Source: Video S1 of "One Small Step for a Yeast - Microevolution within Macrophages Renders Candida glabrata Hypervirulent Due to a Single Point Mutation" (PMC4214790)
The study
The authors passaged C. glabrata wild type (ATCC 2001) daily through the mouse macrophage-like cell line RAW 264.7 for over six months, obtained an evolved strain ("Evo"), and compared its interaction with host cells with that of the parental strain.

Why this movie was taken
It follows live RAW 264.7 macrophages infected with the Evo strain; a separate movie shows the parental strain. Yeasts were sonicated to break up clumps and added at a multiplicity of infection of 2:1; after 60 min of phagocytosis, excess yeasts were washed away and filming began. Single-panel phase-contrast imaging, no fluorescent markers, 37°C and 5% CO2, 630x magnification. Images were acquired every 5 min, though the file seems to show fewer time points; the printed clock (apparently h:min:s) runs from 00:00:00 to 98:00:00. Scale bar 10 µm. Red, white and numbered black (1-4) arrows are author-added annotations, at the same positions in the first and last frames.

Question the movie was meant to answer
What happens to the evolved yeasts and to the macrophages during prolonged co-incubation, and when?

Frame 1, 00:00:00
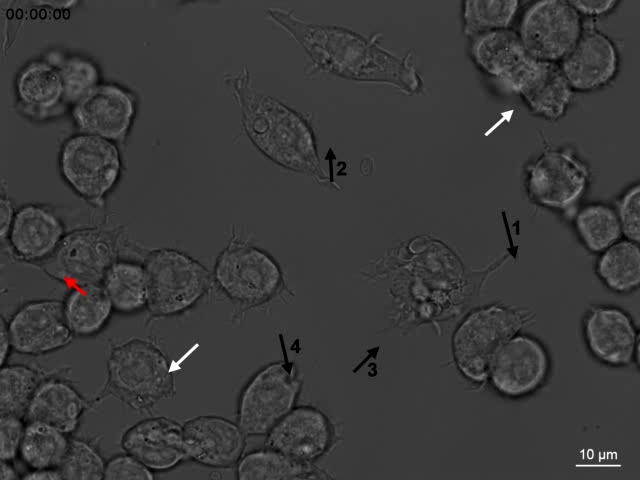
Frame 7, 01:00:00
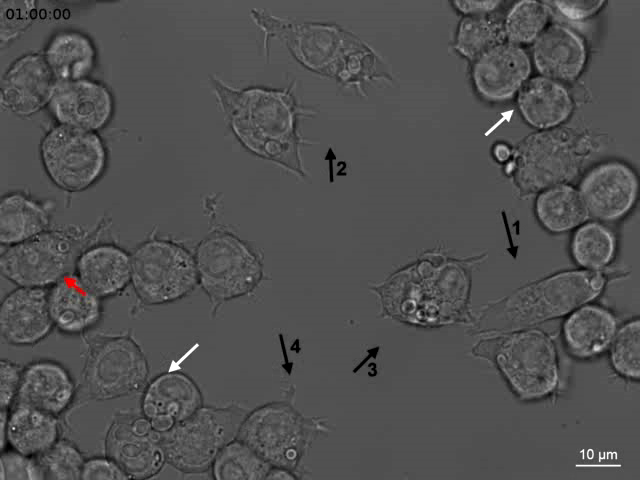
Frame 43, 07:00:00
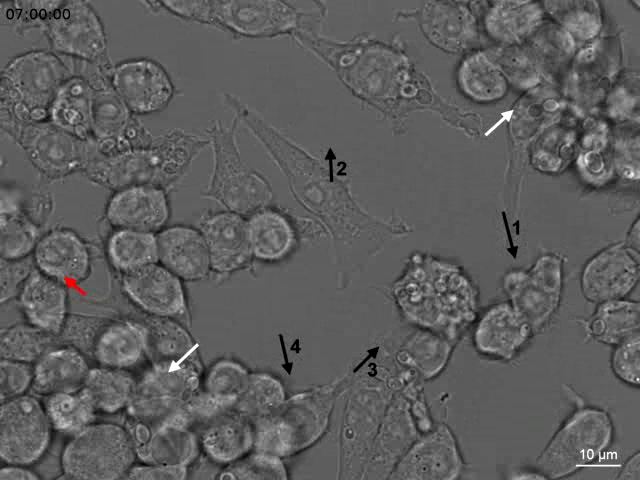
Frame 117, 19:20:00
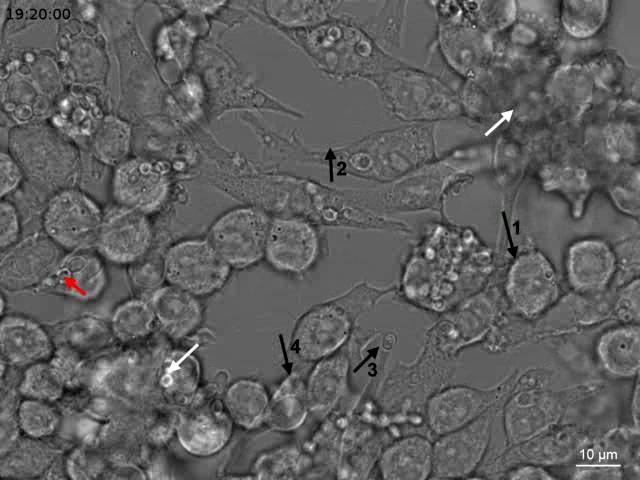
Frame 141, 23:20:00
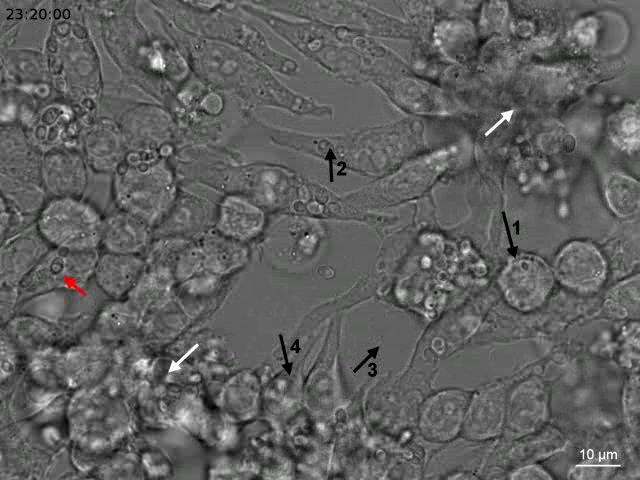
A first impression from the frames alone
Evolved yeasts grow outside hosts as attached, branched chains soon after sonication. Seen: joined pairs from about 2 h, a chain of four at 5 h, and a bright branched cluster of more than a dozen cells at 11 h. Known: C. glabrata normally grows as single budding cells, and the inoculum was sonicated. Inference: daughters complete budding but do not separate, which points to a septum, chitin or cell-separation change selected in macrophages. Attached growth could also make a yeast group too large to engulf. The cluster drifted in, so its growth was not watched, and cells can also stick after separating.

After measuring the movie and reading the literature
Evolved yeast chains: unseparated daughters, plus one joining
Yeasts evolved in macrophages grow as joined chains because daughters fail to separate, as the source paper reports, but of two chains of four whose formation could be followed, one formed by budding and the other apparently by two separate pairs coming together.

The first reader saw evolved Candida glabrata growing outside macrophages as joined chains and branched clusters, and inferred that daughters bud but do not separate. The chains and cluster are real. The inference is right for the strain according to the source paper, but the movie alone supports it only partly.

The deciding tests, two-colour mixing, septum staining and allele swaps, cannot be run on an unlabelled movie. What can be done is to follow how chains form, and the result is mixed: of two chains of four followed, one formed by budding and one apparently by joining.

In the first, a free pair tumbles joined from 1:40 to 3:00, grows a bud at each outer pole, and is a chain of four by 3:40-4:10. It stays together until a macrophage seizes it at 5:20. A chain of four is therefore not too large to be captured.

In the second, two pairs near arrow 1 drift independently for about four hours. At 32:40 they become one chain of four, which then tumbles as a unit, buds and becomes branched. A swap of objects within one ten-minute gap is possible but unlikely. Sticking, the rival the first reader named, thus probably does occur late in this movie.

The 11 h cluster appears at 10:50 with at least 14 cells, regular 3.4 um spacing and two or three branch points, and its arms stay joined as it rolls. Its growth was not watched. Budding without separation remains its likeliest main cause, but a leftover clump or some joining is not excluded.

The parental control is one field. I saw no comparable free cluster by 19 h 40 in every second frame. Yet a joined group of four to five is present at 1:20-2:00, and branched groups of ten or more appear from about 73 h. Attachment as such is not specific to Evo; early large branched growth may be.

The paper supplies the mechanism: tightly connected chains, an abnormal bud-neck layer in electron micrographs, and one CHS2 base change that reproduces the form and whose reversion removes it. It also says larger masses could not be completely phagocytosed without sonication. Figures S2 and S3, on aggregate sizes, could not be opened.

The submitted finding is therefore already in the source paper. What is left is small: one apparent joining event and unremarked parental groups, neither mentioned in the passages I read. Mixing two labelled Evo populations, and two labelled parental ones, in macrophage medium would show how much of each group is clonal.

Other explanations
1. Sticking of separated yeasts or pairs: about 10% for the early chain, about 15-20% as a main contributor to the 11 h cluster, about 75% for the late chain of four. For: two independently moving pairs become one lasting chain. Against: the budding sequence and the TEM necks. Sticking and failed separation can coexist.
2. Clumps left by sonication: about 15% as origin of the 11 h cluster. For: the paper admits remaining aggregates, some of more than 3 cells. Against: singles or pairs on inspection; about 3 doublings from a pair would suffice. Such a clump would itself be attached growth.
3. Medium or crowding effect common to both strains: about 20% as a contributor. For: the parental groups. Against: earlier in Evo; in YPD the parent is single-celled and Evo clumped.
4. Imaging artefact: below 1% for chains and cluster; for the joining event, a swap of objects between frames about 15%.

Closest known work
Nearest is the source, PMC4214790 (opened): same strain, chains, septum defect, gene and engulfment limit. Left as new: only the timing of one budding chain, one apparent joining event and the parental groups.
PMC8809326 (opened, passages): clumping clinical C. glabrata with higher insect virulence; cites the CHS2 and ace2 mutants as clumping. No test here of budding versus joining in Evo.
PMC6742993 (opened, passages): S. cerevisiae forms groups both clonally and by aggregation; same distinction, other species.
PMC13707765 (opened, passages): serum lowers C. glabrata attachment to surfaces; does not address yeast-to-yeast joining in the passages read.
PMC4309424 (abstract opening only): ACE2 loss makes branched snowflake yeast by failed separation.

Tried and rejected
My first report cited the arrow 1 group as attached growth; every-frame viewing showed its chain of four was apparently assembled from two pairs, so that support is withdrawn. A blob detector on raw frames marked macrophage granules. The whole-frame group-size measure gave higher values in the parental movie (median 30, against 16 in Evo); it mostly marks moving macrophages, so it supports neither side, and the early control is judged by eye only. 'Too large to engulf' was rejected for the chain of four.

